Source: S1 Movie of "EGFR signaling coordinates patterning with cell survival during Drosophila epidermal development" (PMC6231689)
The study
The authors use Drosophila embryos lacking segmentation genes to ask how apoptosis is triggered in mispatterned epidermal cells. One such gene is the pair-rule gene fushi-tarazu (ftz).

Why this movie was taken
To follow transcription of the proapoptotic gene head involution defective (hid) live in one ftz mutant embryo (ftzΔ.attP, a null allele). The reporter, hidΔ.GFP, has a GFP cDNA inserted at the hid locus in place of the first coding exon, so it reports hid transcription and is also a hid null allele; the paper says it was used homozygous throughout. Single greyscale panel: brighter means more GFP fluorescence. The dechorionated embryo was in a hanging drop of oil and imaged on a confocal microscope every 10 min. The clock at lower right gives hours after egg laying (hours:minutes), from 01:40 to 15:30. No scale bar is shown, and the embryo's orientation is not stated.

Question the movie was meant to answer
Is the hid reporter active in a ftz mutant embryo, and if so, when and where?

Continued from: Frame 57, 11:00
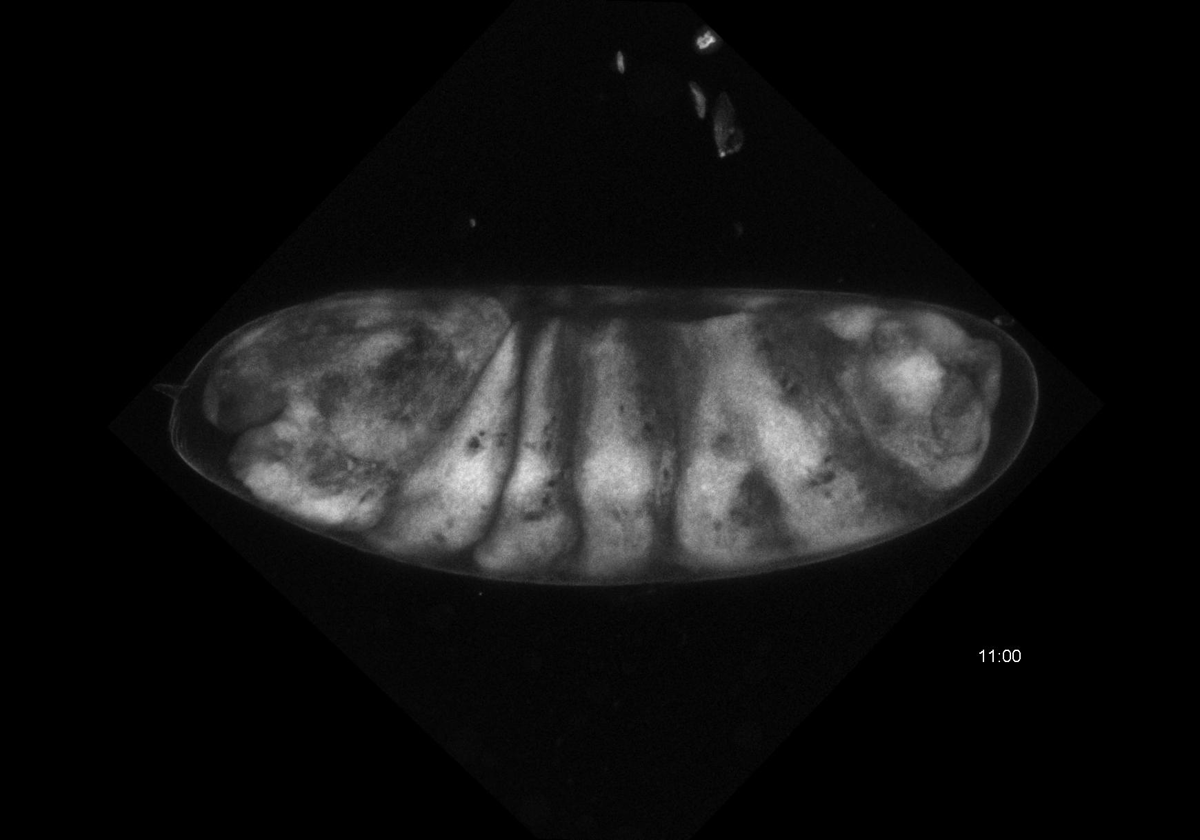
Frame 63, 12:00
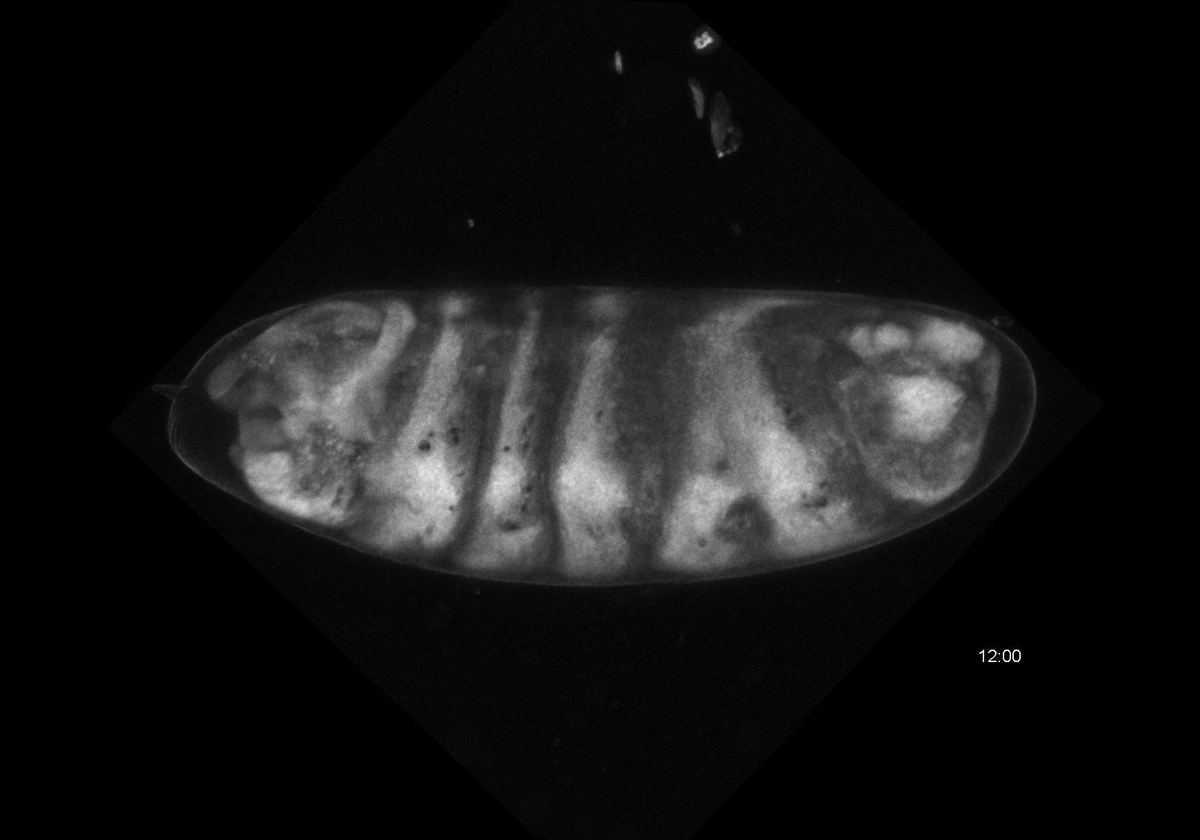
The embryo is drawing its flanks together over the back and rearranging its head, while hid reporter stays strong in the trunk bands but hardly rises further. The patches beyond the dark dorsal slit, faint at 11:00, brighten and line up with the first three bands by about 11:20; they are probably matching bands on the opposite flank. The rear corner of the slit keeps moving forward, so the two edges above the posterior fork run together by about 11:50. Of the front bands, the second bridges to its patch first, by 11:50 to 12:00, while the first and third still show gaps. The dark spots shift mainly forward rather than dorsally, which argues against a large roll.

Fastest after 11:30, the rear dorsal edge of the head becomes a bright ridge and moves forward, with the first band behind it. This resembles the dorsal fold of head involution, but the frontal head parts remain exposed, so internalisation is incomplete.

As bands narrow dorsally, broad dim strips flank the furrows, so the 09:10 preference for folds alone now looks wrong: hid-low cells probably occupy much of these gaps. Small bright specks near the gnathal lobe and dorsal gaps could be haemocytes or cell debris; neither is identified here.

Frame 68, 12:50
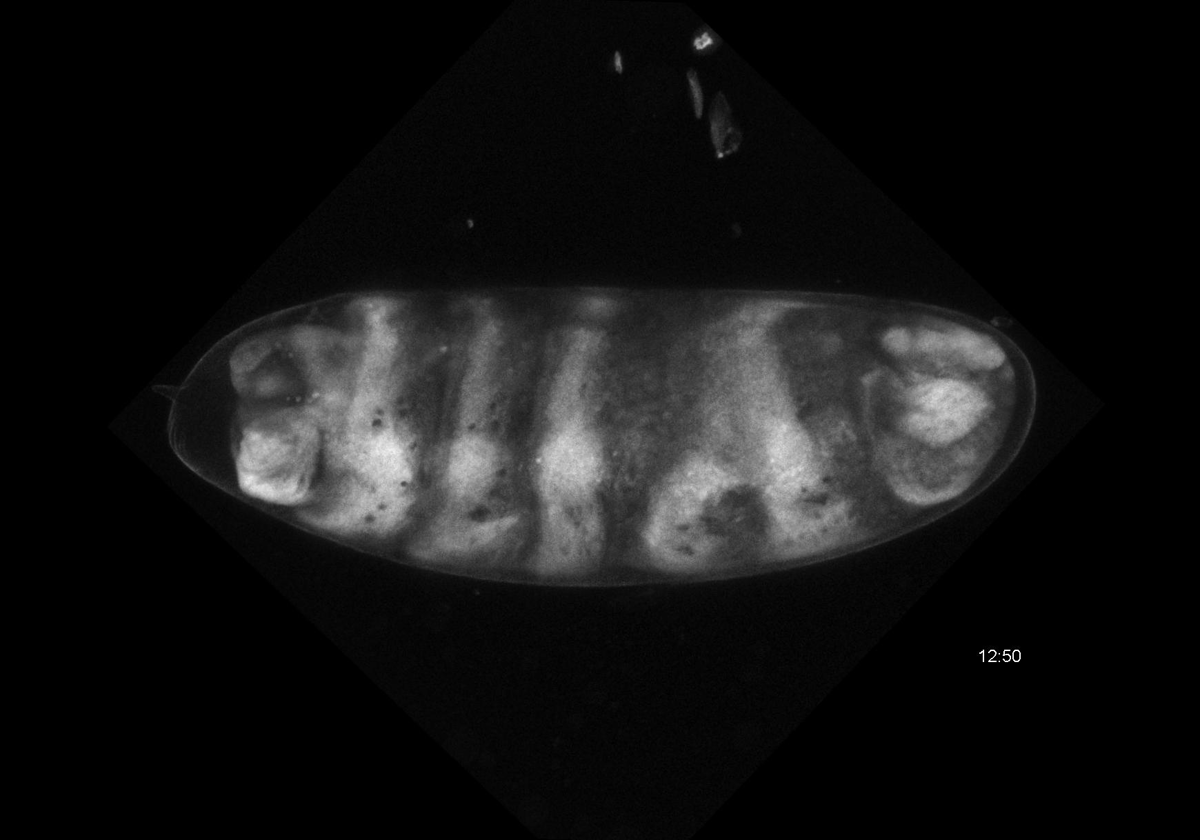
The embryo is finishing dorsal closure at the front while its anterior epidermis continues toward the head. The first band joins its dorsal patch between about 12:10 and 12:30, after the second had already bridged, and by 12:50 only the third still shows a distinct narrow gap. With the rear edges joined earlier, the third band's region is closing last, as if the flanks were sealing from both ends toward the middle, which is how closure proceeds in wild type (PMC5339884). Joining of like bands suggests the flanks match despite the mispatterning.

The first band moves forward most, the third much less, while the tail end shifts slightly backward, so the trunk lengthens. The bright head ridge flattens into the tissue ahead of the first band by about 12:30, and the gnathal lobe becomes compact, with a deep cleft behind it. Frontal lobes stay exposed, so head involution remains incomplete.

The furrows soften but broad dim gaps remain, favouring hid-low cells there. Dark spots travel with their bands, forward and slightly dorsally, as stable hid-low structures would; a slight roll could add to the dorsal shift. The bands do not clearly brighten, so new hid transcription cannot be told from lasting GFP.

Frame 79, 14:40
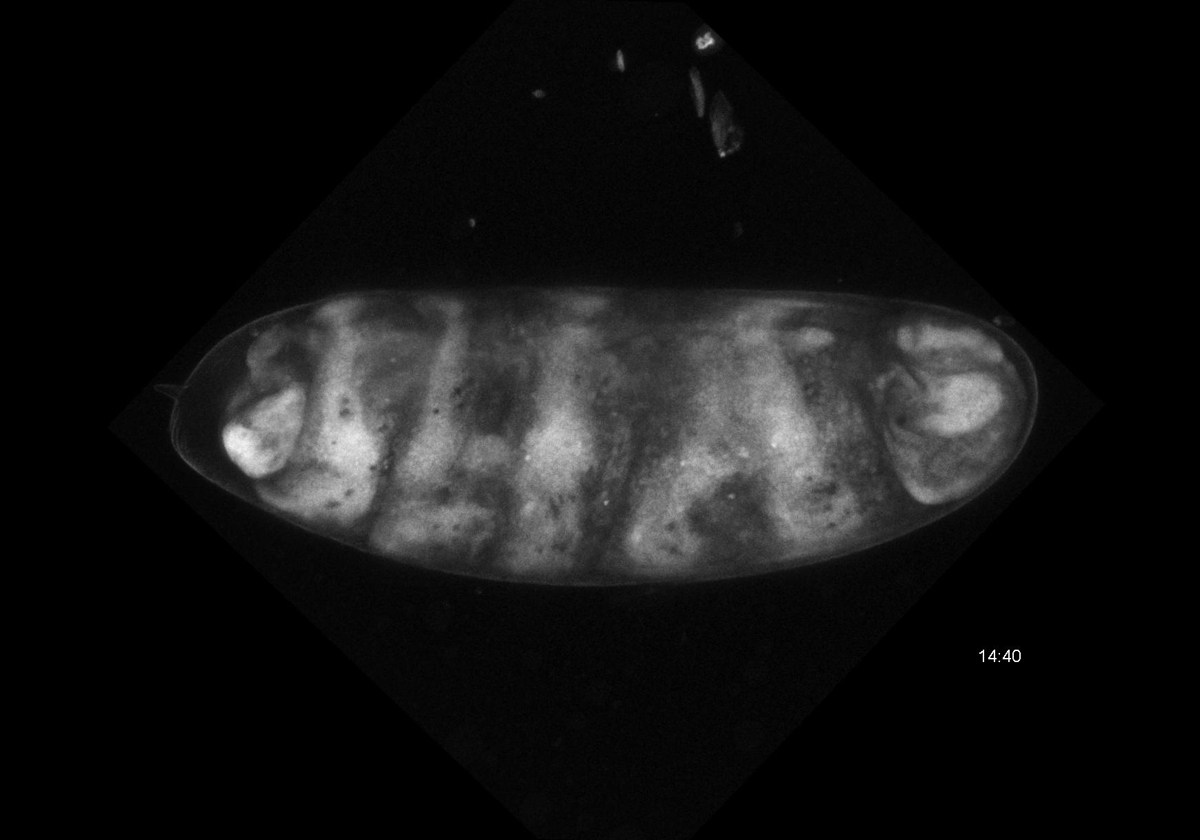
The embryo has nearly finished closing its back, but head involution is stalling. The third band fades into its dorsal patch with little gap left, the last of the three to do so, which fits closure ending in mid-trunk. The first two bands move forward mainly before 13:30 and then slow, while the third shifts less. The first band's front edge covers part of the frontal lobes, which shrink without disappearing. The gnathal lobe becomes pointed by 13:30, then tips dorsally after 14:00 yet stays outside. Lack of Hid probably contributes, since hid mutants fail this step in other work, but losing Ftz could too.

The hid reporter persists at nearly the same overall level, with less contrast: the second band's lateral peak softens, and a rounded patch appears behind it from about 13:10. A compact dorsal spot just behind the fork also brightens, to nearly twice its 12:50 level. Either could be newly hid-positive cells or deeper tissue shifting into view. Lasting GFP may explain much of the remaining signal. Small bright specks appear around the forked posterior bands; they could be haemocytes or debris, and do not establish apoptosis.

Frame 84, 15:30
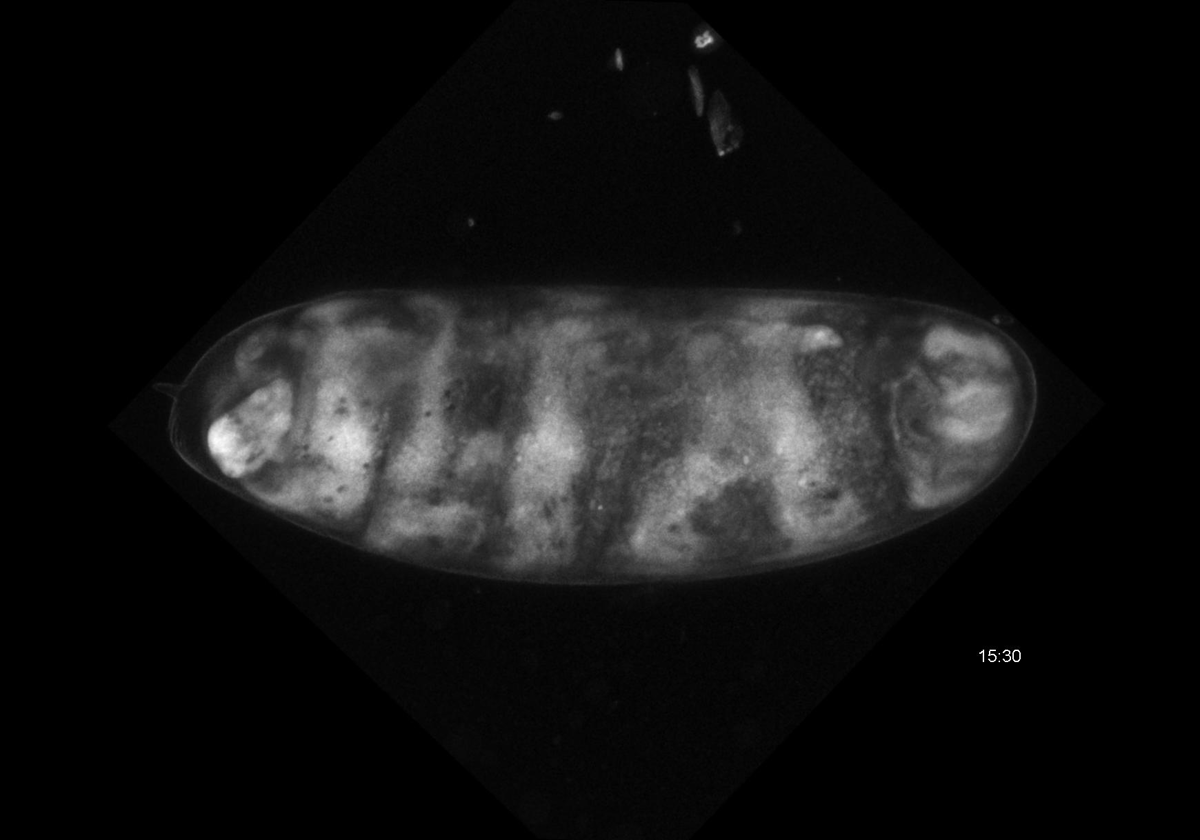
The embryo has not internalised its head. Instead of being drawn under the advancing epidermis, the gnathal lobe moves gradually forward, so the cleft already present behind it widens somewhat, while the frontal lobes remain exposed. The first band hardly advances. This strengthens the reading of failed head involution, though the missing Hid and Ftz cannot be separated here. The tail lobes shift backward and rearrange, mostly after 15:10, so the embryo lengthens slightly, perhaps by early muscle contraction or continued tissue shape change.

The hid reporter keeps its broad bands and dim gaps, including the dark ventral patch inside the posterior fork. This stability fits long-lived GFP in surviving cells, and does not prove continuing transcription. The compact dorsal spot behind the fork is an exception and keeps brightening, through new expression or movement into view. Fine granules become clearer behind the last band; they may be haemocytes, debris or individual epidermal cells coming into focus, so they do not show apoptosis.

Overall, the reporter becomes visible from about 05:10, after pair-rule patterning should have failed, in groups of cells. Attributing that pattern to Ftz loss still needs a ftz-positive control.

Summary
In this embryo, Ftz loss should remove alternate engrailed stripes, leaving mispatterned epidermal cells. The hid locus makes GFP instead of Hid, so cells that activate hid glow and may be spared Hid-driven death. From 01:40 to 02:50, the probable blastoderm shows no patterned reporter; early specks and the granules seen from 03:00 are probably yolk. The germ band probably extends by about 05:00, and soft patches appear from about 05:10. By 07:40 these are broad trunk bands, which brighten as the germ band retracts, mostly by 09:10. hid-low zones and furrows separate the bands. Overall signal climbs until about 11:00, then levels off. From about 10:20 the flanks close over the back, first at the rear; of the three front bands the second bridges by about 12:00, the first by 12:30 and the third last, by about 14:40. The head remains exposed at 15:30, probably partly because Hid is missing. Reporter persists to the end, but stable GFP cannot show that transcription continues. Surviving or dying cells were not tracked.

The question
Yes: the hid reporter is active in this ftz mutant. No patterned signal is seen at 01:40 or 04:00. It first appears at about 05:10, is clear by 05:50 and strong by 07:40; because GFP lags, transcription starts earlier. The frames at 09:10 and 12:00 show where: broad, repeated trunk bands, strongest laterally, with hid-low gaps, plus signal in the head, gnathal lobe and tail. The movie answers activity and visible timing clearly, but location only partly, since band identity and tissue layer are unmarked. Without a ftz-positive control, it cannot show which expression depends on losing Ftz, and it does not measure apoptosis.

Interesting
1. The two posterior bands stay joined dorsally around a hid-low ventral patch (09:10–15:30). This could mean incomplete segment separation, or positional identity that differs dorsoventrally. The fork is clear; its cause is uncertain. Stain Engrailed and Wingless with GFP in several ftz embryos.

2. Small dark spots multiply within the bands by 11:00 and travel with them. They may be sensory cells or oenocytes that keep hid low; holes left by lost cells are also possible. My confidence in any identity is low. Co-stain with Cut, an oenocyte marker, a membrane marker and cleaved caspase.

3. Signal peaks laterally from about 09:10, and ventral parts stay at roughly half that level in the third band to the end; only the second band's peak clearly softens late. Dorsoventral cues could tune hid, or lateral tissue could simply be thicker. Confidence is high for the peak, low for regulation. Compare nascent hid transcripts with a uniform nuclear marker, then alter Dpp or EGFR signalling.

